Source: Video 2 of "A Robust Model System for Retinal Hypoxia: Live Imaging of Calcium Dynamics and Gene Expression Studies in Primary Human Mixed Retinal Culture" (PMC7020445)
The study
The authors grow mixed cultures from human donor retina, containing neurons, astrocytes, Müller glia and microglia, and use them to study chemically induced hypoxia through calcium imaging, gene expression and protein staining.

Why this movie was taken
It is the hypoxia recording, paired with a no-stress control (Movie S1). Hypoxia was mimicked with 150 µM cobalt chloride for 24 h in serum-free medium, before imaging. Cells are loaded with the dye Fluo-4 (green, brighter when cytosolic calcium rises). The dye does not distinguish cell types. Single panel, EVOS fluorescence microscope, 20X, 37°C. The methods state one image every 10 s for 10 min (600 s); no clock is printed, and the file has only about 51 distinct frames, so exact frame times are uncertain. Scale bar 200 µm. The methods describe a photobleaching correction during analysis.

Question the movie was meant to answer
How does cytosolic calcium behave over time in individual cells of the treated culture, and how does this vary between cells?

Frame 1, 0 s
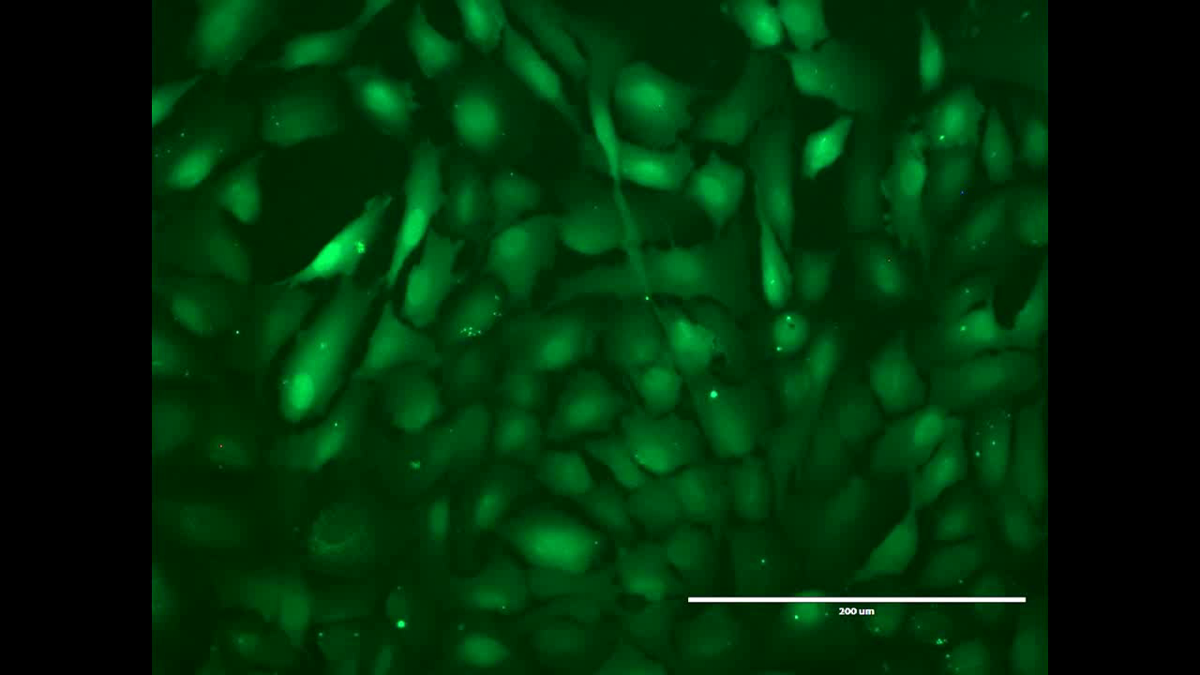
This is a mixed culture of human retinal neurons and glia that has already spent 24 h in cobalt. Cobalt is known to inhibit the prolyl hydroxylases that mark HIF-1α for destruction, so cells switch on a hypoxia programme although oxygen is present. Retinal cells normally hold cytosolic calcium near 100 nM, using ATP-driven pumps in the plasma membrane and ER, sodium–calcium exchange and mitochondrial uptake. Channel opening or IP3-triggered store release raises it briefly, and glia can pass the signal on through gap junctions or released ATP. The recording tests whether treated cells hold, raise or pulse their calcium.

Most cells remain spread and attached in a patchy near-monolayer and retain Fluo-4, so their membranes are largely intact. Broad, flat cells predominate, probably glia; spindle cells and one with a long thin process could be glia or neurons. A few spindle cells are much brighter than their flat neighbours, which may mean higher calcium, but thickness and dye loading also differ, so one frame cannot decide. The brighter central ovals are probably nuclei, where the cell is thickest and Fluo-4 often reads brighter. Small puncta are probably dye trapped in vesicles or lysosomes. Only changes within each cell will reveal calcium dynamics.

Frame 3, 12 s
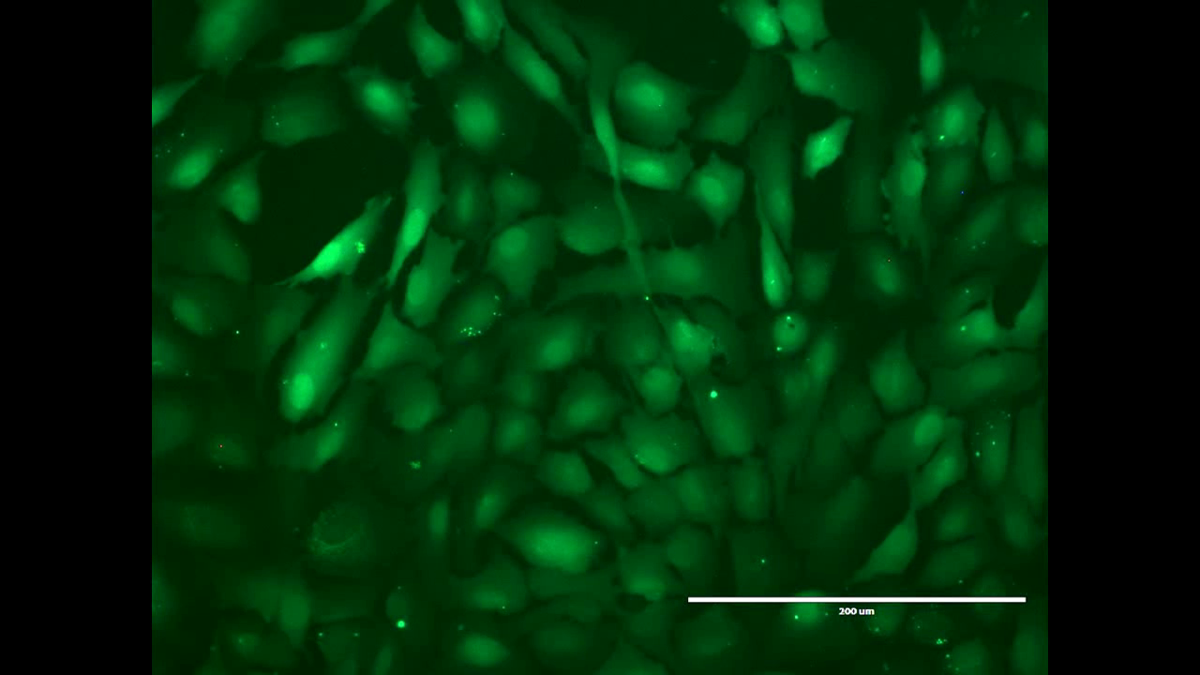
No calcium change can be read here, because this frame repeats the opening image rather than adding a new exposure. The apparent calm of the cells, including the steady lead of the bright spindles over their flat neighbours, therefore says nothing yet about whether entry and leak are balanced by pumping and exchange, or whether any cell is at the peak of a brief spike.

The possibilities from the first image stay open: a bright spindle could hold high calcium, be partway through a slow transient, or simply be thicker and more heavily loaded with Fluo-4. A calcium wave cannot be excluded either, since no time has been sampled in which it could travel.

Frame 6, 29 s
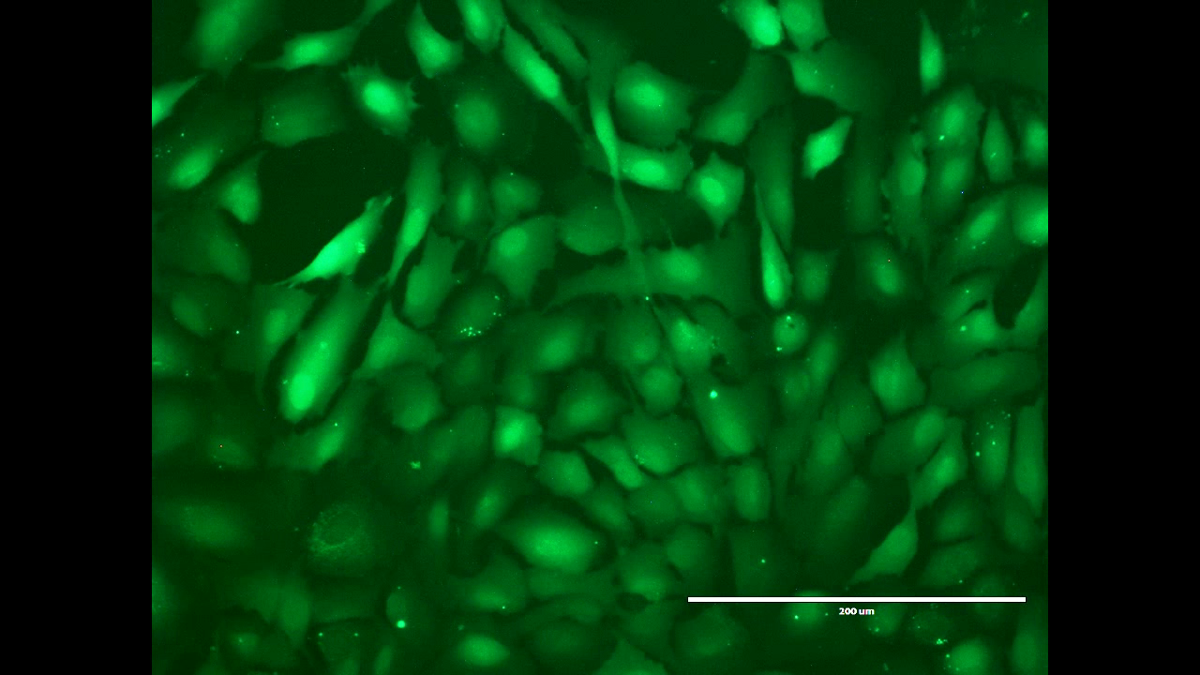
Individual cells have now shifted their cytosolic calcium independently. The whole field, including the cell-free gaps, is about a third brighter, so that part is exposure or display scaling and only departures from it report calcium. By that standard Fluo-4 rises in the small polygonal cell within the crowded central sheet, which doubles, in a flat cell beside the large elongated one, in one of the paired upper spindles and in cells at the far edge. The broad, rounded cell near the spiny one does not share the general gain, nor do the slender spindle and the broader cell beside it, so their calcium has probably fallen.

The risers are scattered among cells that follow the general gain, with no front, which favours cell-autonomous release. The evidence against a wave is weak, however: astrocyte waves in culture travel at about 9–23 µm/s (PMC5640625), so one could cross much of this roughly 530 µm field before the next new image. IP3-driven store release is a plausible source in glia; falling cells are probably pumping calcium out or into the ER. The brightest spindle is clipped at the top of the intensity range, so its calcium cannot be judged here. Without the control, none of this can be assigned to cobalt.

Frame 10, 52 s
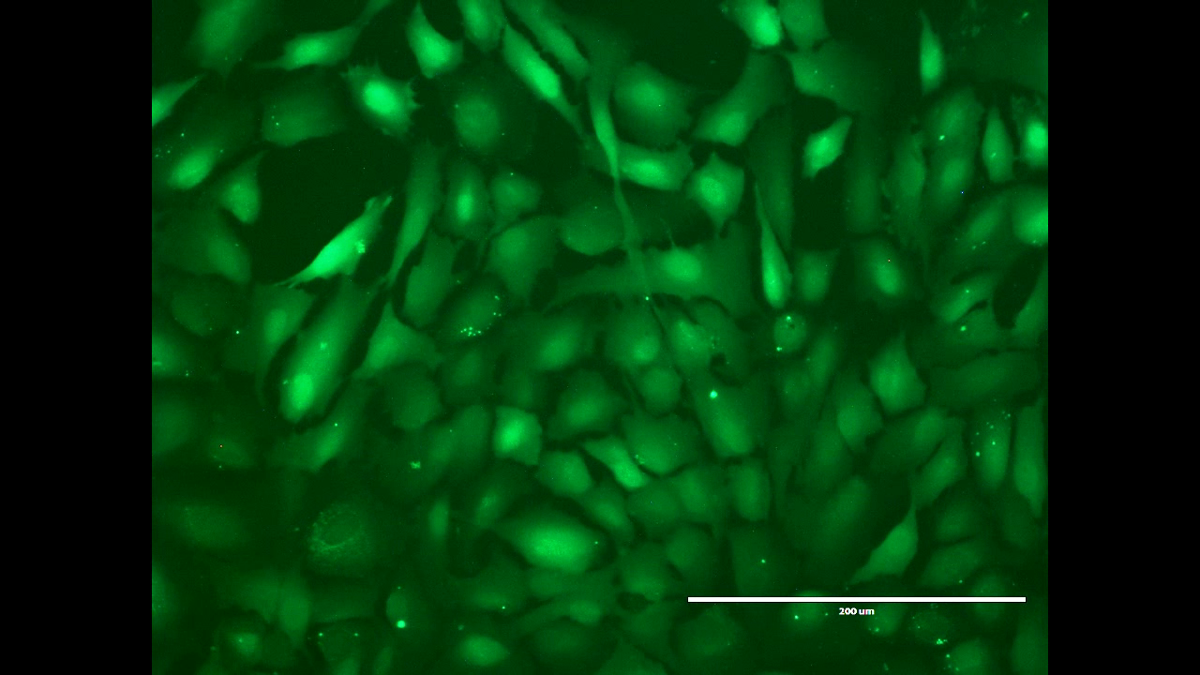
Calcium activity is turning over across the culture: some cells are coming down from raised calcium while others are starting to rise. Fluo-4 falls most clearly in the slender spindle beside the brightest one, with smaller losses in its broader companion, in the flat cell flanking the teardrop-shaped spindle and, only slightly beyond the general dimming, in the large elongated cell. Such falls fit clearance by pumps and exchangers once release or entry slackens. The field as a whole dims by about a tenth, so bleaching contributes, but it cannot explain the simultaneous rises in a small oval cell near the large gap, a narrow cell in the central sheet and a cell at the far edge.

Beside the slit-shaped gap, one cell dims as its immediate neighbour brightens. That could be a delayed handover, but without a travelling front, independent timing is equally plausible. The polygonal cell stays high, so calcium signals differ in duration as well as onset. Outlines hold, arguing against contraction or dye leakage as the cause.

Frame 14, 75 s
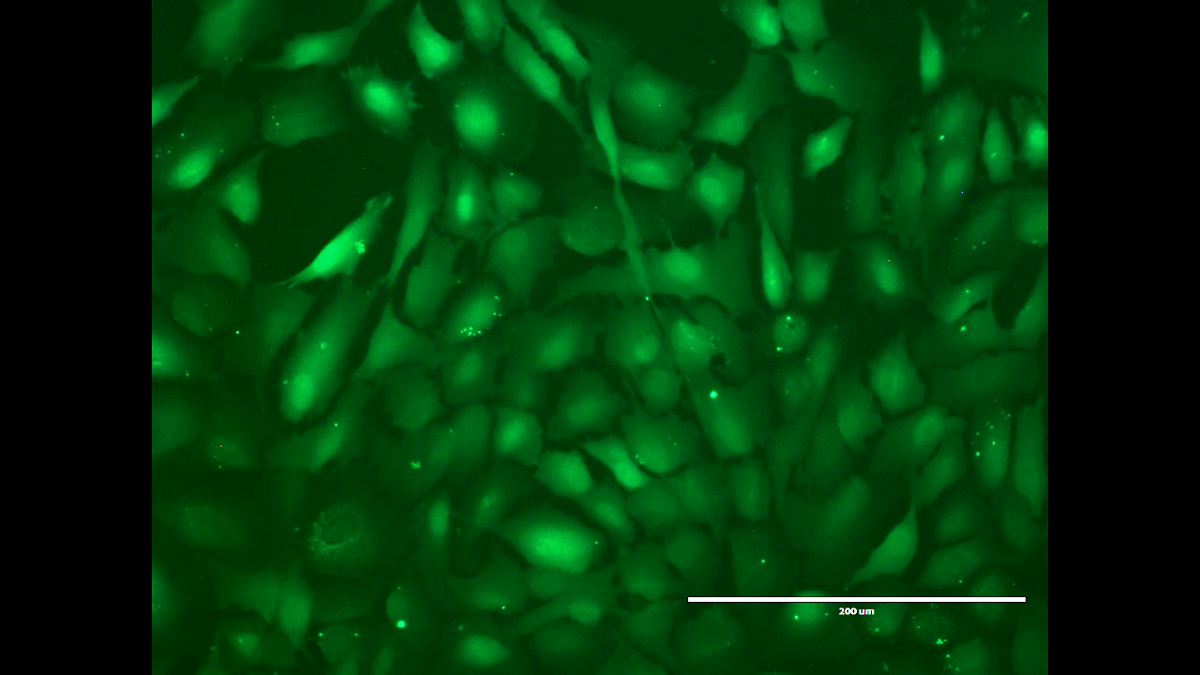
Individual cells are now completing calcium transients while others begin. The broad rounded cell near the spiny one, which had dropped relative to the field by 29 s and was still low at 52 s, about doubles its signal above background relative to the field. This may be an IP3-receptor-driven release after the ER store has refilled, although one clear peak does not establish a rhythm. The signal is strongest over its thick centre, where calcium probably equilibrates with the nucleus through its pores.

The polygonal cell in the central sheet does the reverse: high in the two previous images, its Fluo-4 now falls, showing that its rise was a slow, reversible transient. The flat cell beside the large elongated one also fades. Cytosol brightens in the puncta-bearing oval cell while its puncta stay put, supporting trapped dye rather than local calcium hotspots. Close neighbours still go opposite ways, as in the paired upper spindles, so no wave is evident. The brightest spindle stays high, consistent with sustained elevation or heavy loading.

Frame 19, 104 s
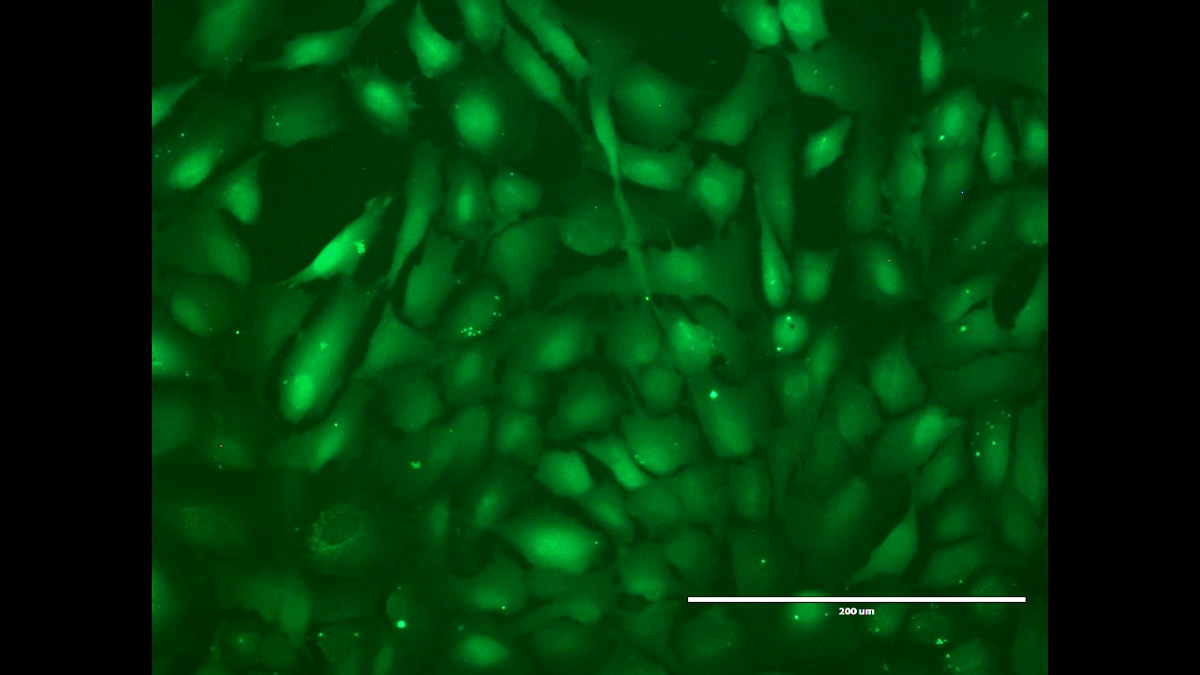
More cells hand over between rising and falling calcium. The large elongated cell, whose signal had sunk relative to the field by 75 s, fills with Fluo-4 signal again, a candidate for repeated release. The small rounded cell below the teardrop-shaped spindle brightens strongly, while its dark inclusions, probably vacuoles, still exclude dye. It could be a stressed cell or a microglial cell, but one rise does not show failing calcium control.

The puncta-bearing oval cell completes a brief transient: its cytosol dims while its puncta persist, strengthening the case for trapped dye. The central polygonal cell falls further, and the spiny cell and its rounded neighbour ease down, as expected if pumps and exchangers now outpace release. Near the far edge, one cell brightens as another close by dims. Gap-junction or ATP coupling could link them, but the sampling is too coarse to order the two changes, and a fast local wave could be missed.

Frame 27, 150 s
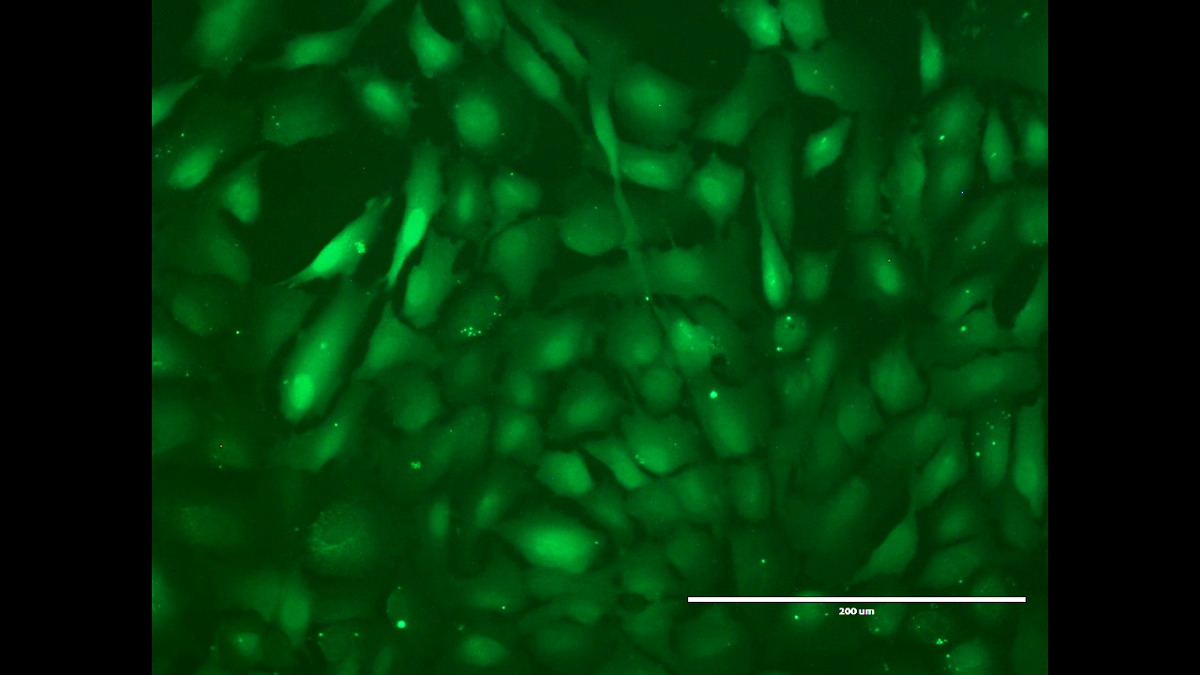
The slender spindle beside the brightest one now drives its own calcium up over two successive images: Fluo-4 is higher at 127 s and much higher by 150 s, filling cell body, tapered end and probable nucleus. A rise lasting tens of seconds fits store release, perhaps prolonged by store-operated entry, but the sampling cannot resolve its steps. The broader cell alongside it starts to brighten in the same image. That synchrony makes local coupling through gap junctions or ATP plausible, but the bright spindle across the gap barely changes, so no general wave is evident.

A cell beneath the slit-shaped gap near the far edge flares at 127 s and is back down by 150 s, a much briefer pulse. The small vacuolated cell also falls back, so its rise was reversible and it can still clear calcium, which weakens the idea of failing control. In the cell with the perinuclear ring of puncta, signal fills the dark nuclear area by 150 s while the ring stays sharp, probably as calcium enters the nucleus. The large elongated cell stays high, so its second rise is prolonged.

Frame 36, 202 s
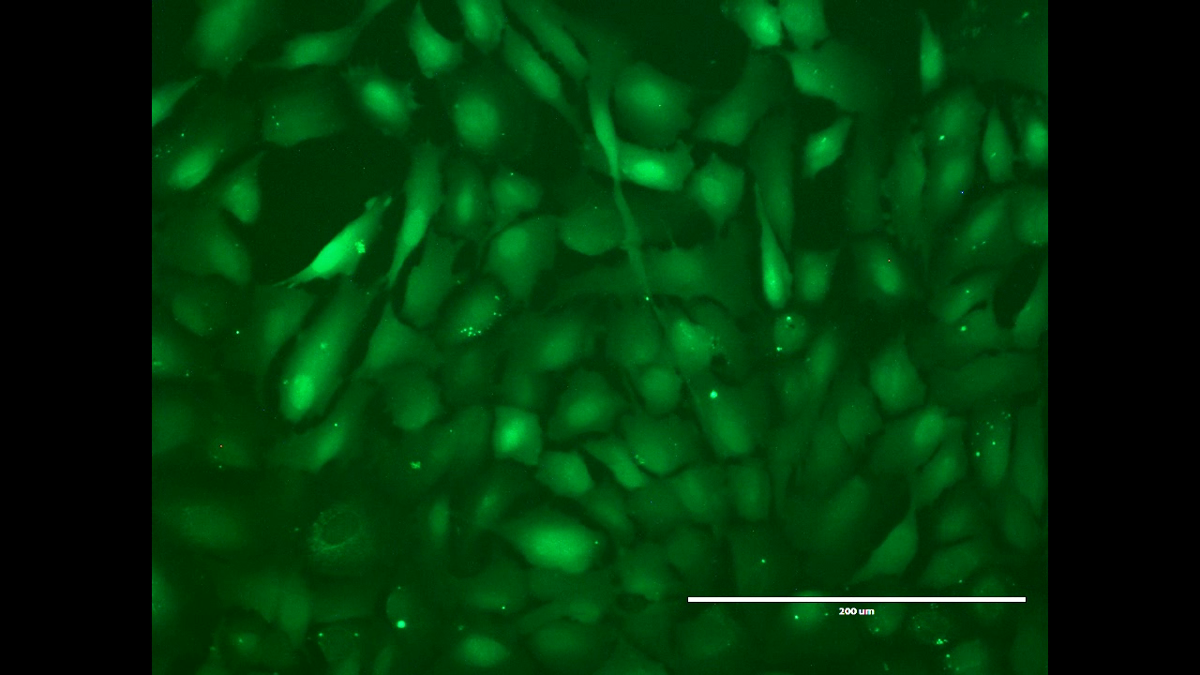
The slender spindle and its broader companion both end their calcium rises, but at different times. The companion's Fluo-4 falls by 173 s, while the spindle stays high and drops only by 202 s. Shared onset may reflect coupling, but each cell seems to set its own duration, probably through its store content, entry and pumping.

The polygonal cell in the central sheet, the same cell that was high at 29–52 s, rises again over both new images and peaks at 202 s, about 150 s after its last high point; its ER store has probably refilled. A cell at the far edge that was bright at 52–75 s also has a second rise by 173 s. The puncta-bearing oval cell brightens again by 202 s, and a broad cell touching the long process brightens most then, so repeated release is now well supported.

In the cell with perinuclear puncta, the nuclear area is dark again by 173 s while its puncta and the neighbouring cells keep their sharpness, which favours a reversible calcium rise over a focus shift.

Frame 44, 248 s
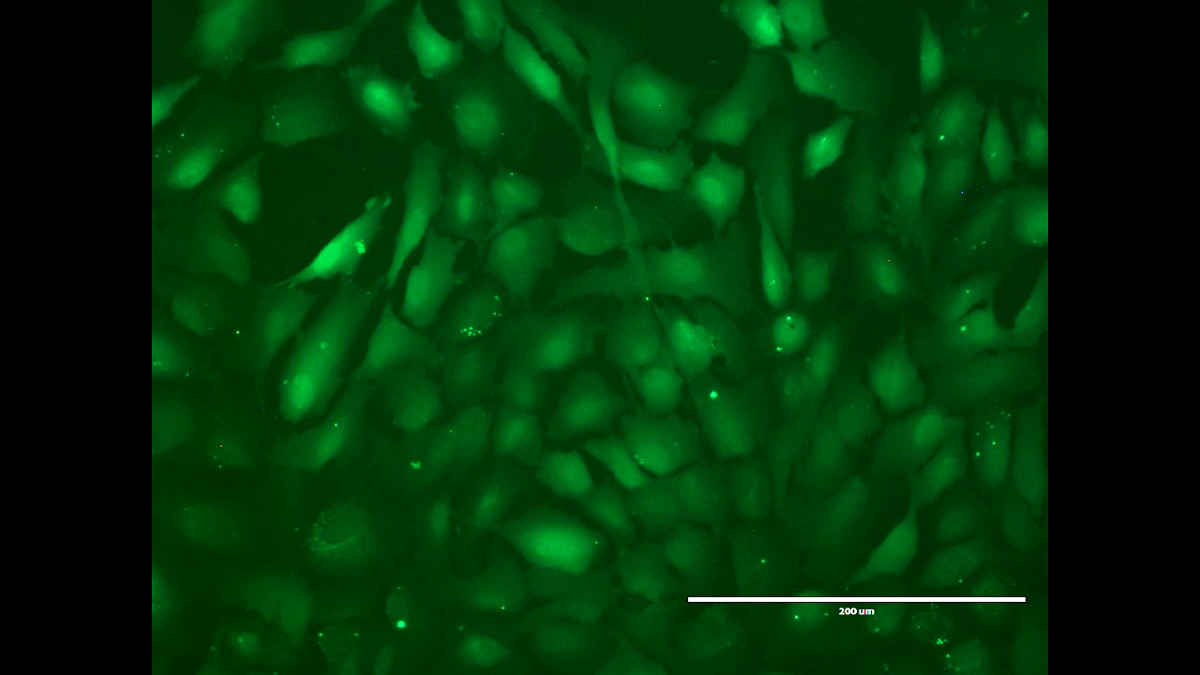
Several cells finish a calcium transient here as others begin another, so repeated, reversible signalling looks common in this culture. The central polygonal cell loses Fluo-4 over two successive images, completing its second transient. The broad cell touching the long process also fades, mostly at the end, and the oval cell's cytosol dims around its persistent puncta. These staggered declines fit each cell clearing calcium with its own pumps and exchangers as release or entry wanes.

A cell at the far edge about doubles its signal by 225 s and is already falling by 248 s, while the cell next to it is declining, so adjacent cells keep separate timing. The small vacuolated cell brightens again, further evidence that it can signal and recover rather than slide into overload. The broad companion of the slender spindle rises by 248 s, while the spindle has returned to a low, steady level. Their earlier shared onset may therefore have been coincidence, or their coupling may be intermittent. In the cell with the ring of puncta, the nuclear area fills again at 248 s, as it did at 150 s, so a repeating calcium rise is now the better explanation.

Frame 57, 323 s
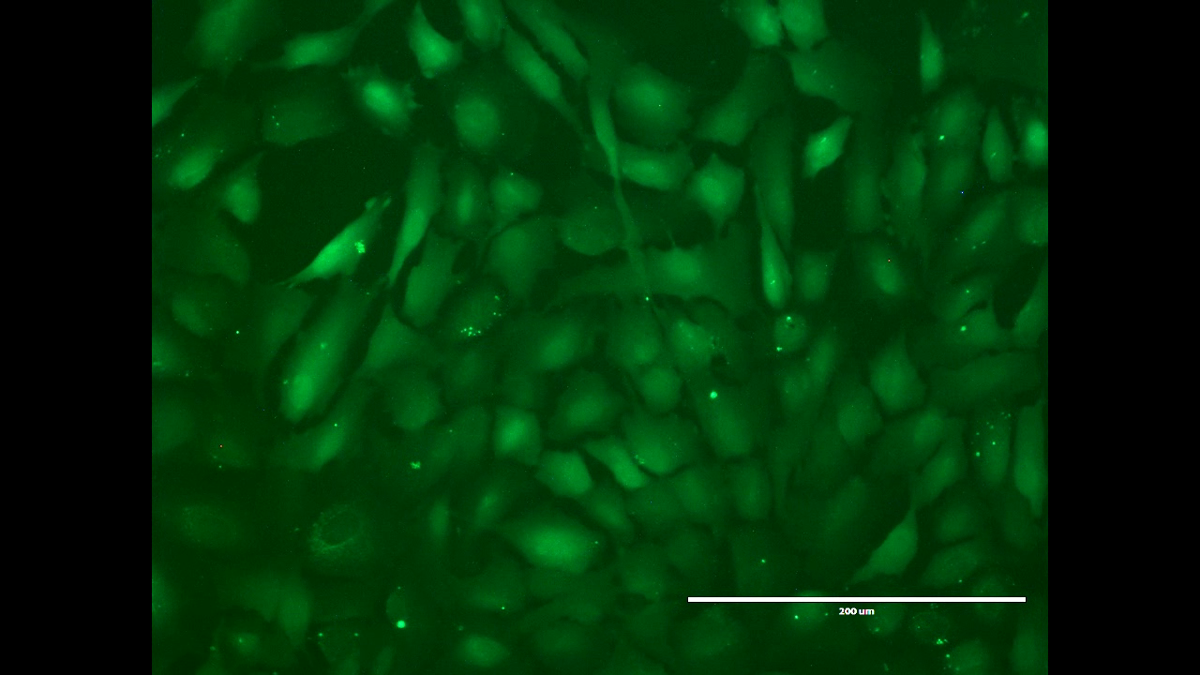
A small diamond-shaped cell above the teardrop-shaped spindle peaks in a calcium transient and starts down: its Fluo-4 is highest at 277 s, still high at 300 s, then falls by 323 s. A pulse lasting tens of seconds is typical of slow glial store release followed by pump-driven clearance, and longer than a single neuronal spike would give, though shape alone cannot identify the cell. The surrounding cells show no comparable pulse, so the signal stays local.

The small vacuolated cell loses its second rise by 300 s and remains low, so it has now cleared calcium twice, further evidence against overload. The slender spindle's broad companion and the dark-speckled cell beside the long process also come down. By 323 s the polygonal cell in the central sheet begins a third rise, and the far-edge cell that pulsed before brightens strongly. They lie hundreds of micrometres apart with quiet cells between, so a visible wave does not link them; two separate oscillators of similar period would look like this.

The brightest spindle has been sliding since about 200 s. Because most cells dim a little, bleaching probably contributes, so mild declines alone do not show recovery.

